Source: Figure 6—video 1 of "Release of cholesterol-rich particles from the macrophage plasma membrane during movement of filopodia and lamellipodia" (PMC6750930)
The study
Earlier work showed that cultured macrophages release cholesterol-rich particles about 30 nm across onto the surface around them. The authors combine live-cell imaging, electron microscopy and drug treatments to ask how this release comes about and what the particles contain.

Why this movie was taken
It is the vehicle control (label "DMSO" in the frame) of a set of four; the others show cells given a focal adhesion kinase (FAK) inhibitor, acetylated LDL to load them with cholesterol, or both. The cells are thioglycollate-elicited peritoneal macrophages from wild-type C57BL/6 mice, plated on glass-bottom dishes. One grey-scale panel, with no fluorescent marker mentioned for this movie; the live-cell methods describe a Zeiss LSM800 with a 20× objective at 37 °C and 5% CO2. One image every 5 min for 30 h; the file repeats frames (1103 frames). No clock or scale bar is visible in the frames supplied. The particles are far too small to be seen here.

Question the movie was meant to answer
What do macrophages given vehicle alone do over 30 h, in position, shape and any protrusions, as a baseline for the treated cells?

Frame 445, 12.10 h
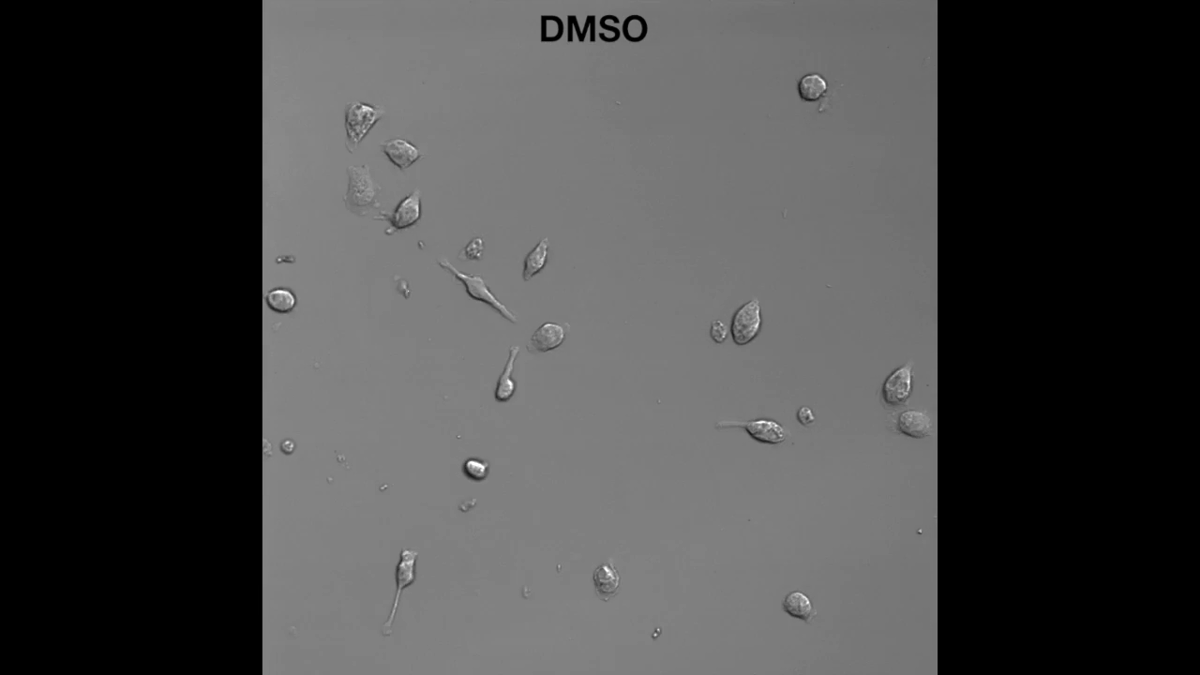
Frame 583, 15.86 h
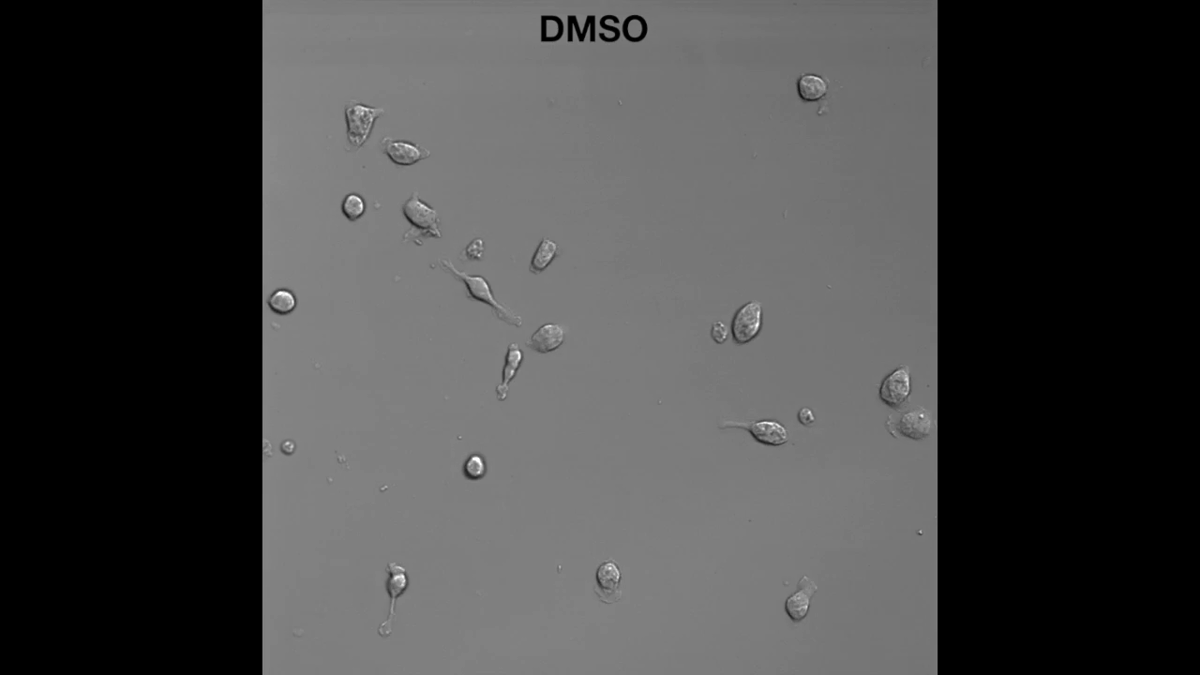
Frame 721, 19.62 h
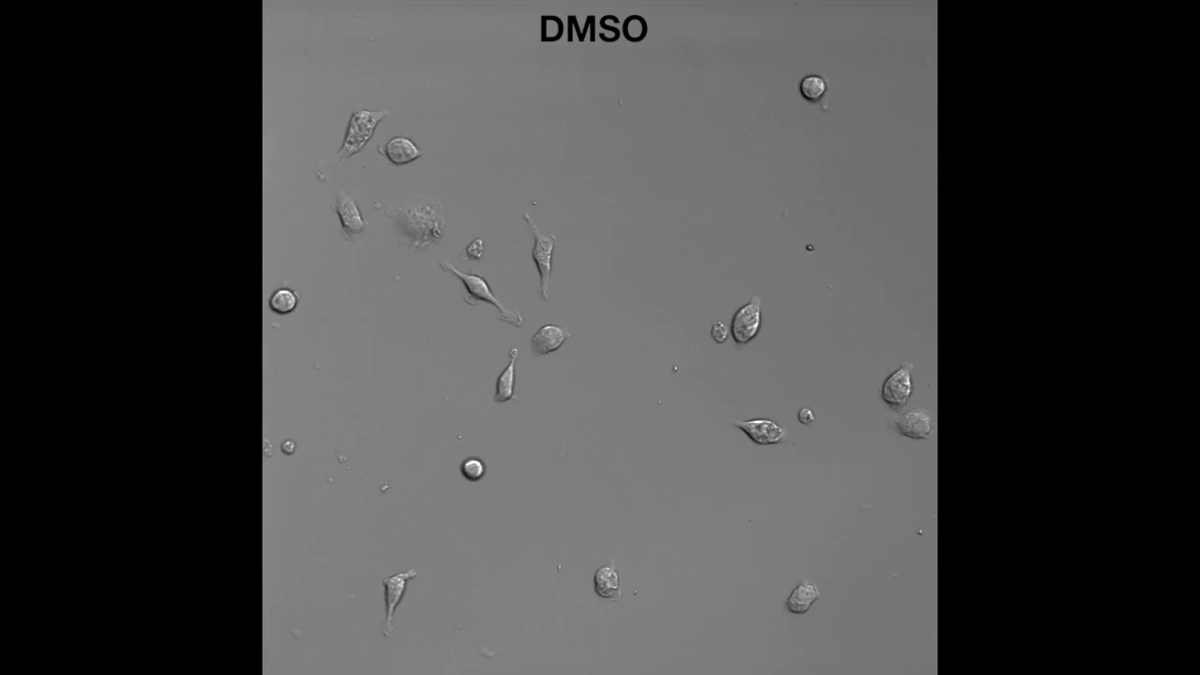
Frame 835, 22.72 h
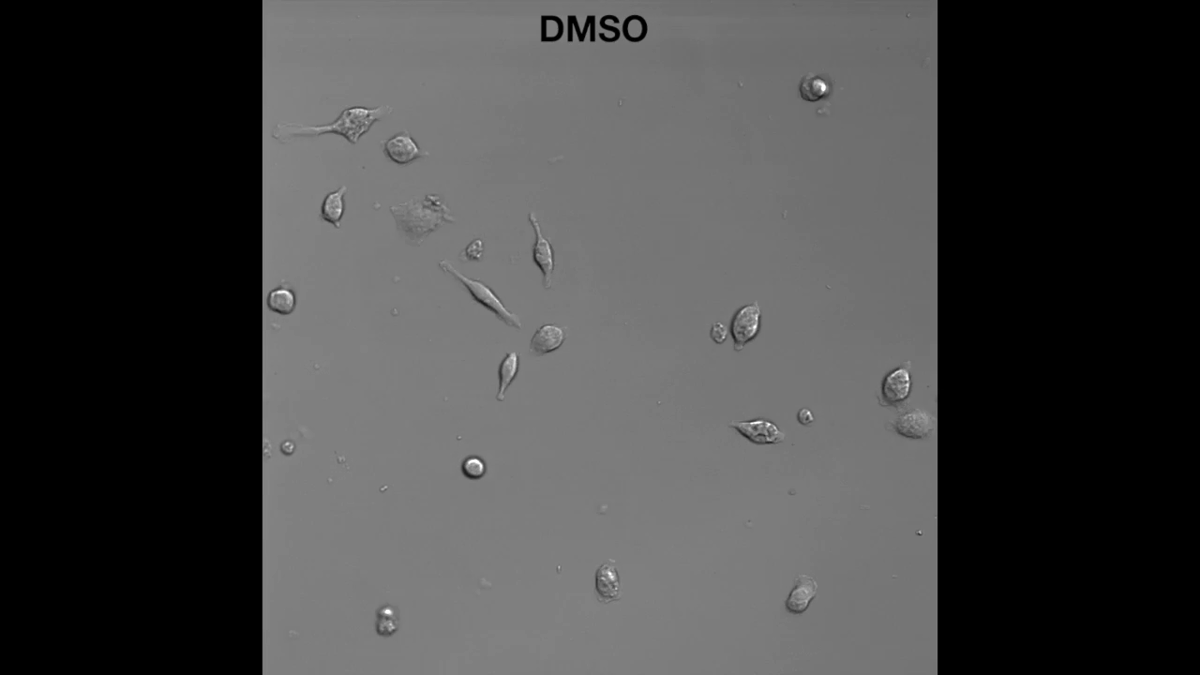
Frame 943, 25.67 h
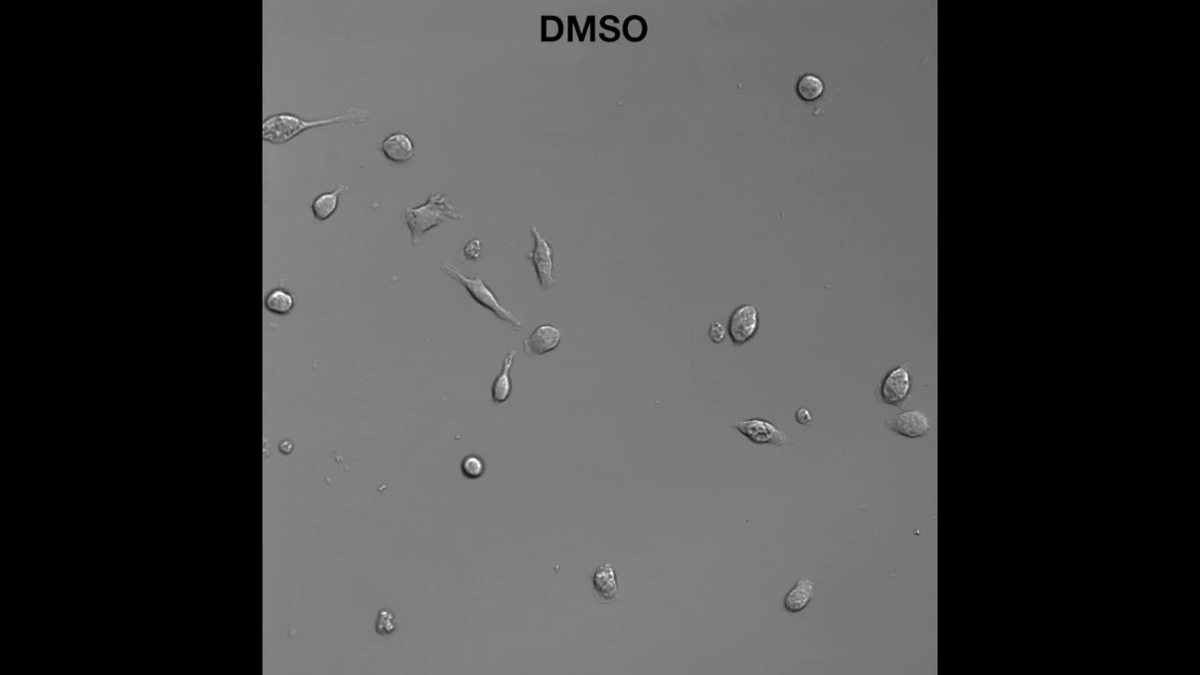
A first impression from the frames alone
A persistent ruffle domain appears to travel slowly one way around the cell edge, surviving the change from tall cell to thin sheet. Seen: folds sit on the left side at about 10.3-11.1 h, lower left at about 12.0 h, underneath at 12.8-13.7 h, lower right at 15.4-16.3 h, right at 17.1-18.9 h and upper right from about 21.4 h to 25.7 h. Most ruffles in this movie last minutes; this cell seems to keep one ruffling sector for over ten hours while it drifts along the perimeter. Inference: a self-sustaining actin or adhesion domain may creep around the rim, or the whole cell may rotate. If it is one structure, it is a long-lived polarity that does not drive travel and persists through flattening, which the notes do not explain. Continuity between the sampled frames is assumed, not proven.

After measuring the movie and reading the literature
Forked membrane fold slowly circles one macrophage
In one macrophage, a folded, two-pronged patch of the edge stays recognisable for about 19 hours and moves stepwise about 200 degrees round the cell in mainly one direction, while the cell hardly travels and changes from rounded to flat and back.

This is one cell. Two tests it needs are missing or conflicting: the fork was followed along a hand-guided path, and sliding along the edge was not separated from turning of the whole cell. No molecular marker exists, so cause is untested.

In the vehicle-control movie one macrophage of the upper cluster rounds, stretches, flattens at about 16.7 h and contracts after 23 h, yet moves little. The first reader suspected that a ruffled sector crept one way round it for ten hours. At full frame rate a recognisable structure does. Folds build on the left from about 6.3 h, and a pair of prongs grows from their upper end at about 8.6 h. This fork points left until about 11 h, lower left at 13-16.5 h, downward at 17-19 h and right from 22 h, about 205-215 degrees counter-clockwise. It rests for hours and then shifts. In the flat phase an angle measure without hand waypoints gives +84 degrees from 18 to 22.5 h. Turned so the fork always points one way, the images show a similar fork-fold form from 8.8 to 27.4 h.

Some measurements go the other way. The folds slip back by about 14 degrees at 17.25-18 h and 12 degrees after 22.5 h. A free path search beats 300 randomised versions but hops between features and steps backward twice. The fork blurs at 12.7-12.9 h and at flattening, and at 13-16.5 h it stays put while the ruffled edge moves on.

The mechanism is unresolved. The tail of the rounded cell turns far less than the fork and flow is strongest near the folds, favouring sliding; correlation at 30-60 min shows the opposite side turning more than the folds, favouring swivelling, and both methods are noisy. The steady prongs look more like adherent folds or fibres than active ruffles. A dragged remnant is not excluded.

None of 17 other positions, 10 in two treated movies and 7 here, showed a sustained one-way turn; early sloping bands in three were not followed up. In one FAK-inhibitor cell, material stayed on the glass as the cell left.

The source passages read mention mobile edges and particles at the lagging pole, not a circling fold; the two figures opened show one-sided folds at single times. Main Figure 6 was not opened. The nearest paper opened, on Dictyostelium edge waves, concerns fast waves in migrating cells. What remains new is persistence and a large turn in one cell.

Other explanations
1. Whole-cell swivelling carrying a fixed appendage (about 25%): for, common fork-fold arrangement and greater opposite-side rotation at 30-60 min lags; against, the tail moves much less than the fork in the rounded phase.
2. Debris or a cell remnant stuck to the cell and dragged round (about 12%): for, constant forked shape, debris and dead cells in the field; against, folds develop at the cell edge and prongs emerge from them at about 8.6 h, with no particle seen landing at the 5-min spacing. In one FAK-inhibitor cell nearby material stays on the glass as the cell moves.
3. Different ruffles joined by eye (about 5%): for, changing lower-right edge at 15-16.5 h, backward steps, two blurred gaps, guided path; against, kymographs, null and preserved two-pronged form.
4. Drift or DIC shading (about 3%): DIC shading has a fixed direction, registration residuals are small, and the fixed speck nearby does not turn with the fork. Shading does dominate the simple texture angle in the rounded phases.

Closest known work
Nearest opened: PMC3305346 (passages). Dictyostelium edge-curvature peaks move along the cell edge (about 35 um/min when unattached) and stay fixed to the substrate when attached. Same: an edge feature displaced relative to the cell, stationary while attached. Different: fast, alternating sides, migrating amoebae. Left as new: one recognisable forked fold lasting about 19 h on one nearly stationary macrophage and turning about 200 degrees in steps.
PMC6750930 (source, passages opened): same cells and edge motion, no circling reported in what was read. Not opened, abstract only: PMC3080874 (circular dorsal ruffle waves), PMC7380942 (Rho GTPase edge waves), PMC8116050 (competition among polarity sites in yeast). Eight searches gave few relevant hits, so absence from print is weakly tested.

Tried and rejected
Automatic segmentation failed: outlines merged with the neighbour and missed the thin lamella. The texture-weighted angle was dominated by DIC edges in the rounded phases and is used only for 18-22.5 h. The free Viterbi path switches features before 17 h, so its 255-degree net turn is not the result. Optical flow and lagged correlation do not agree on interior rotation. Other-cell kymographs used fixed, hand-picked centres and one ring: several cells hold fixed ridges. Some show sloping bands in the first hours (main 798,593; FAK-inhibitor 568,335 and 524,156); at fixed centres cell displacement can produce these, but I did not check each, so a brief turn in other cells is not excluded.

